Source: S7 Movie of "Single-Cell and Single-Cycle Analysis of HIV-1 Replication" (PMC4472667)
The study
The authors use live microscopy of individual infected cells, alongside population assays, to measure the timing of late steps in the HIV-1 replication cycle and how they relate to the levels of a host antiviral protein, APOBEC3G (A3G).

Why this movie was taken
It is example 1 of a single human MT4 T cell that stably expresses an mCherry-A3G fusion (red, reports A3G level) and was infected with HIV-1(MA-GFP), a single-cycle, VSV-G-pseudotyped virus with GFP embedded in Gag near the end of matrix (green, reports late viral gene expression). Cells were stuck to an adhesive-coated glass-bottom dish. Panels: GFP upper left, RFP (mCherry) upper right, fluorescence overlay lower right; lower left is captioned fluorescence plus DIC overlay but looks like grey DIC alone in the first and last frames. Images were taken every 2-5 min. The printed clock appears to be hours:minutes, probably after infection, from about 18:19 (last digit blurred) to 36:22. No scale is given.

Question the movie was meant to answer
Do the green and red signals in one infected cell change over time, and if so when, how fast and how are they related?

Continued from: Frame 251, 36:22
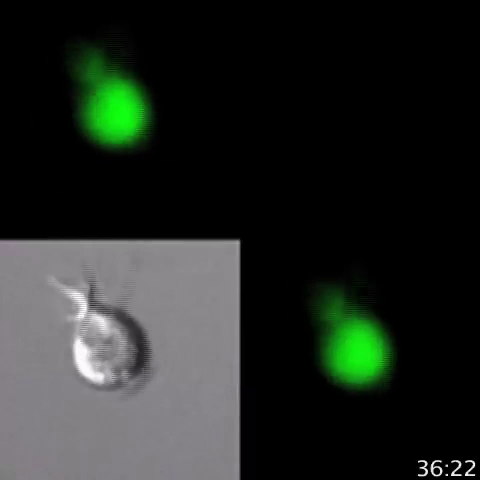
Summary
In this infected T cell, HIV-1 gene expression and the host antiviral protein A3G change in opposite directions. From other work, Rev exports viral RNAs encoding Vif and Gag, and Vif sends A3G to the proteasome. From 18:19 to 22:50 the cell held abundant mCherry-A3G, mostly near display saturation, and no detectable Gag. A3G dropped to about a third at 22:59, too fast for turnover alone, and recovered only partly, to about three quarters at 24:00. It then fell persistently, left faint patches by 24:17, and was undetectable from 24:43 to the end at 36:22. MA-GFP gave a first trace near 24:00, was clear by 25:05, and its whole-cell signal rose about threefold from 25:27 to 27:45, fourfold more by 32:23, and half as much again by the end. It stayed largely diffuse, as expected of mostly unassembled Gag. Its fast swings followed rounding, protrusion or focus, but the slow rise persists when compact shapes are compared. The cell repeatedly built and withdrew fronts, and did not visibly divide or lyse. A3G suppression fits Vif action, but Vif itself was not seen.

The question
Yes, both signals change, and the movie answers the question partly. The contrast between 18:19 (A3G bright, Gag dark) and 27:45 (the reverse) shows the switch clearly, and 32:40 to 36:22 show that it lasts. A3G first weakens at 22:59, and its final disappearance takes about 45 minutes, from 24:00 to 24:43. Gag's first trace comes at the start of that final fall, and most Gag accumulates over the following 12 hours. In the study's second MA-GFP example, A3G likewise disappears only after Gag is visible, about two hours later, and its signal swings more than tenfold beforehand. Brief dips are therefore poor evidence of degradation, and the lag varies between cells. In HeLa sensor cells A3G declined with a half-time of about 4.6 hours (PMC11915839), so the steep fall here is probably exaggerated by a display that hides weak signal. Exact onsets and rates remain uncertain because of saturation, thresholds, GFP maturation, focus and distinct images only about every nine minutes. Without a Vif-deficient control the movie cannot establish cause.

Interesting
First, the compact body is roughly a quarter larger in outline at 32:01-34:51 than at 26:01-26:10, and the cell never divides in 18 hours. This could mean growth without division, or just flattening or swelling. Vif and Vpr disturb the cell cycle in other cells, although live imaging placed the block in mitosis and not at G2 (PMC11906157), and this cell shows no prolonged mitotic rounding. Confidence is low. Volume imaging with a cell-cycle reporter, using viruses lacking Vif or Vpr, would test it.

Second, the cell repeatedly changes its front, often between successive images nine minutes apart, while its body moves little. Protrusion clearly persists, but whether infection destabilises polarity is unknown, since the adhesive may trap the cell. Tracking uninfected and infected cells on the adhesive and on ICAM-1, with an actin reporter, would separate these causes.

Third, Gag remains largely diffuse without resolved membrane patches, even when bright; the only clear gaps are rounded hollows at 30:39-30:52, perhaps the nucleus or vacuoles. Cytoplasmic Gag may greatly exceed assembling Gag, or out-of-focus light may hide budding sites. The diffuse appearance is clear; absence of assembly is not. TIRF imaging, particle-release assays and an assembly-defective Gag would test this.

